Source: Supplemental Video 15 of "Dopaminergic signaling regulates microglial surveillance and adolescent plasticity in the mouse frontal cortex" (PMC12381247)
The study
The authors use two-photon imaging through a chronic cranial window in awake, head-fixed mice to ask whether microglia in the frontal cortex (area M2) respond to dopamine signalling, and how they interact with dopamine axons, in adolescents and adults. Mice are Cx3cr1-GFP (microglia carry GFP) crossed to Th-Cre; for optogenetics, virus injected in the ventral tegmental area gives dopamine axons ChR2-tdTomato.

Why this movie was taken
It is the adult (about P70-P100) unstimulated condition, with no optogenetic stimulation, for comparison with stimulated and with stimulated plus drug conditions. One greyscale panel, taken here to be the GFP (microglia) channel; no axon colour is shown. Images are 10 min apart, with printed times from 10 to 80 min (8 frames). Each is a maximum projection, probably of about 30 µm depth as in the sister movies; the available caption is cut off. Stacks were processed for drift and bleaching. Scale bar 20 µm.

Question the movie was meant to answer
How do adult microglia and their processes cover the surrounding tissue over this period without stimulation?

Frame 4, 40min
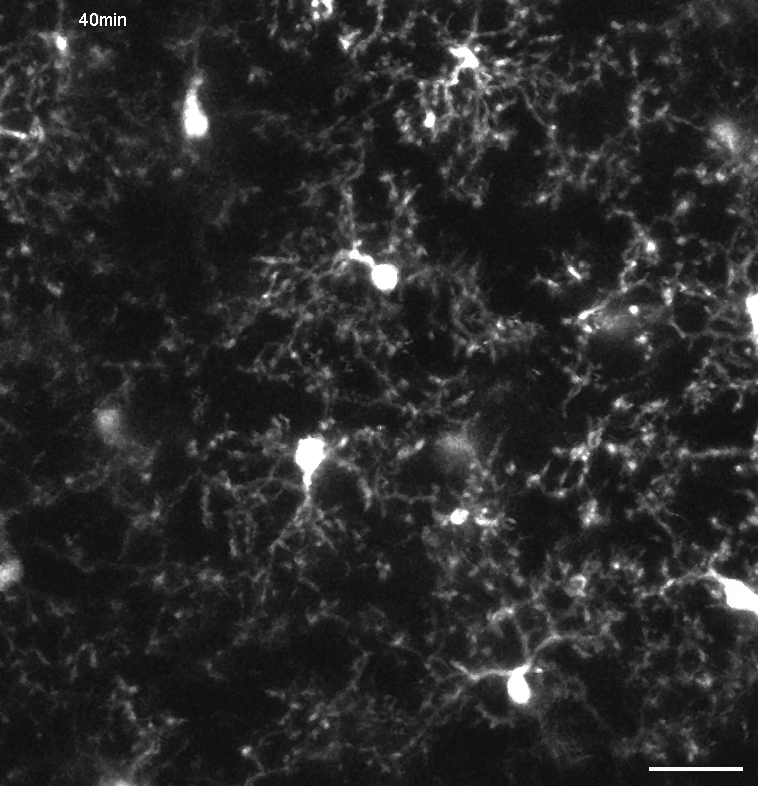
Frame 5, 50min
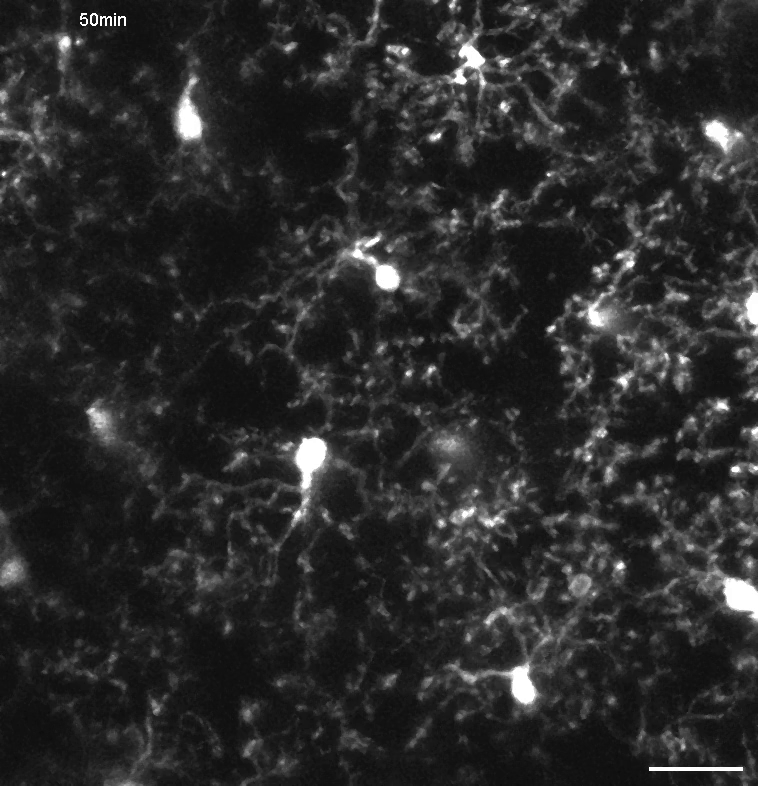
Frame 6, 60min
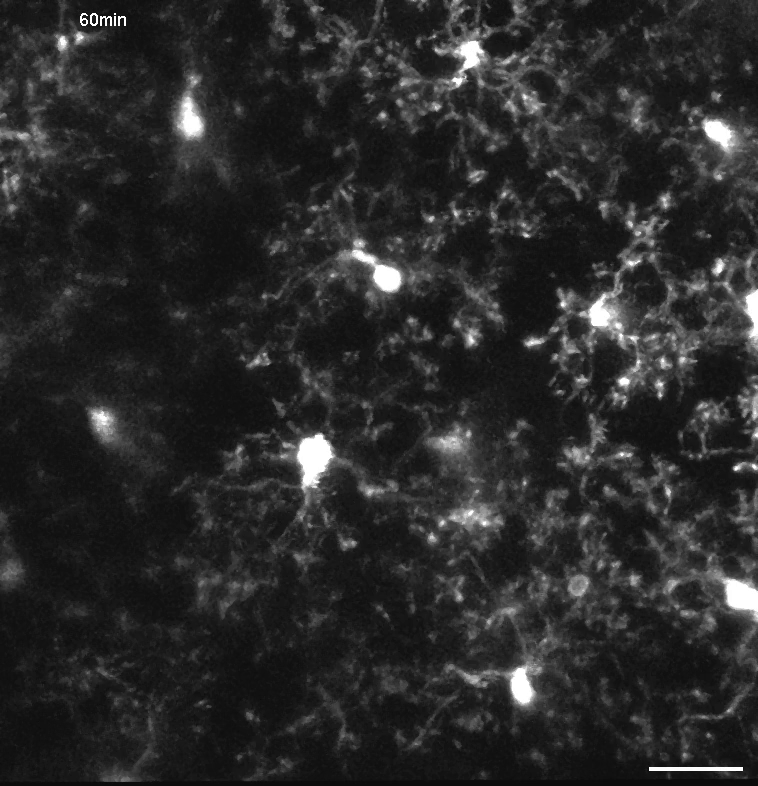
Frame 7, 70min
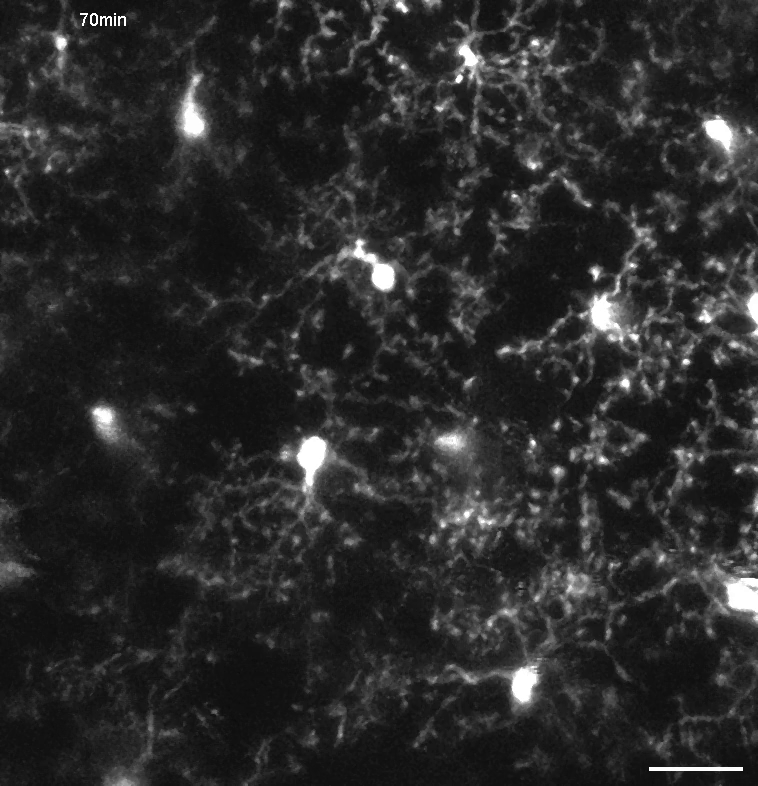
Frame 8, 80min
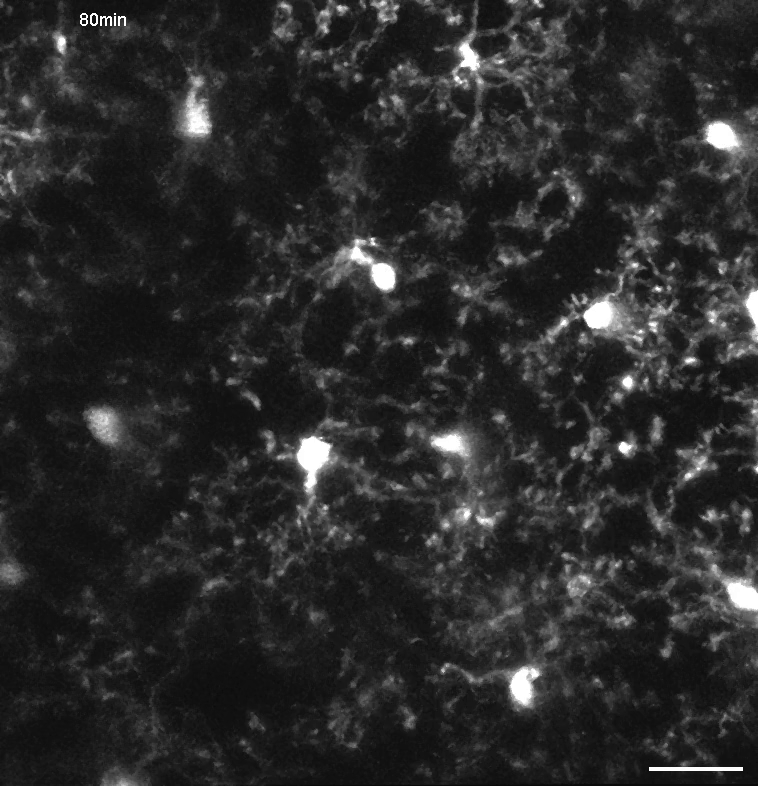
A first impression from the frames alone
Open C closes into a small ring that stays in place for at least 30 min. Frames show a process curled into a C at 40 min. A ring about 4-5 µm wide with a dimmer but labelled centre is present at 50 min and recurs at the same place and size to 80 min, though partly masked at 70. It holds position across the largest rearrangement of the surrounding mesh. Established knowledge: microglial cups can form and retract within minutes. Inference: it may be a stalled cup, a process wrapped around a neurite or small soma process, a swollen hollow tip, or a vacuole. A long hold in unstimulated adult cortex is unexpected for ordinary tip turnover.

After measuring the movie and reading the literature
Brain immune cell branch closes into a ball
In one spot of one movie of an unstimulated adult mouse brain, a microglial branch appears to curl into a cup and close into a rimmed ball about 4.7 µm wide that is still there 30 minutes later, as if a microglial cell were slowly swallowing or wrapping something in place.

Microglia, the brain's resident immune cells, constantly extend and withdraw fine branches. In one spot of this movie of unstimulated adult mouse cortex, a branch seems to do something slower. The tests that would prove what it is cannot be run: the movie has no depth planes, no label for swallowed material or lysosomes, and frames 10 minutes apart. It is one event, and none of five other movies opened showed another.

What is seen: a bright bar at 10 and 20 minutes, a crescent at 30, an open C at 40, a complete rimmed disc at 50 and 60, the disc partly covered at 70, and a rimmed disc at 80. So the first reader is right, though the build-up starts by 30 minutes. The width is 4.5-5.1 µm from 40 to 80 minutes. Local brightness rises between 20 and 30 minutes and stays up, while sideways shift is under 1.5 pixels.

Single-frame loops are common in this mesh, so a ring alone means little. Persistence with the right form is rarer: of 16 top persistent matches viewed in five movies, this is the only rimmed disc; the rest are cell bodies or blurred bright bodies. Against the reading, fine texture is no more stable here than elsewhere, and two blurred cell bodies in the field brighten and dim, showing that imaged depth shifts somewhat.

Ball or loop? In a blur model a flat ring has an empty centre and a closed shell 0.33-0.52 of the rim; the measured value is about 0.64. This fits neither exactly. A thick-walled or partly filled pouch would do, and so would a ring with processes above or below. The likeliest reading, 60-65%, is a cup closing into a phagosome-like pouch or a tight wrap of a small object. Chance overlap and depth shift are the main rivals. Cargo, mechanism and parent cell are untested.

The source paper does not mention it in the text searched, nor in the adult figures and supplements viewed; it counts area and contacts. Cups on microglial processes are known: in spinal cord slices, control cups last about 5.6 minutes and phagosomes travel to the soma. A review describes engulfment by terminal branches of resting microglia and clearance over 25-95 minutes in culture, so the long hold is compatible with ordinary digestion. What remains is a single filmed case of slow closure held in place in awake adult cortex, worth checking in the original stacks.

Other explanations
1. Chance overlap of twigs at different depths: about 15%. For: 30 µm projection, many single-frame loops, texture not conserved. Against: smooth nearly complete rim at 50 and 60 min, same place and size, ordered approach, the only rimmed disc among 16 top persistent matches viewed.
2. Swollen hollow tip or vacuole without cargo: about 10%. For: fuller centre than an empty shell; cargo unlabelled. Against: the C at 30-40 min looks like an opening being closed.
3. Axial shift revealing a pre-existing body, so that 'closing' is partly a change of imaged depth: about 10%. For: two blurred somata in the same field brighten and dim strongly. Against: a 30 µm projection hides such shifts except at its faces; the site's centre stays 111-127 in all eight frames. Cannot be excluded without z-planes.
4. Motion or saturation artefact: under 2%. Tearing is visible at 70 min beside the ring, not at 50 or 60; site maxima there 183-206.
Within the main explanation, engulfed cargo and wrapping of a living neurite, bouton or small process cannot be separated.

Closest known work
Nearest opened: PMC7250868, two-photon Cx3cr1-GFP spinal cord slices. Claw-like cups form and retract on processes; control cells 3.13 cups per 30 min, mean 5.6 min (8.5 after nerve injury); phagosomes move to the soma. Same: cup on a process of GFP microglia. Differs: slice, spinal cord, short retracting cups, mobile phagosomes.
PMC3558702 (review, opened): terminal or en passant branches of unchallenged microglia engulf; clearance of an apoptotic cell 25-95 min in culture; cup-like phagosomes travel to the soma in mouse neocortex (citing Nimmerjahn 2005; original not opened). Same: site, shape, duration. 
PMC9837165 (opened): ramified microglia of healthy adult macaque retina contain pieces of neurons and glia by EM; fixed, no timing.
PMC5964317 and PMC9674339: abstracts only.
Left as new: one filmed case of slow cup closure with no seen retraction or transport for 30 min in awake, unstimulated adult frontal cortex.

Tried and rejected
Generic ring score, dominated by dark mesh loops. First rimmed-disc script returned nothing, rewritten. Texture-persistence test came out negative. Template matching also picks out somata, so it is specific only after viewing the hits. Automatic radius fits at 40 and 80 min discarded, replaced by ray edges. PMC7319765 not available; PMC4412879 no match.

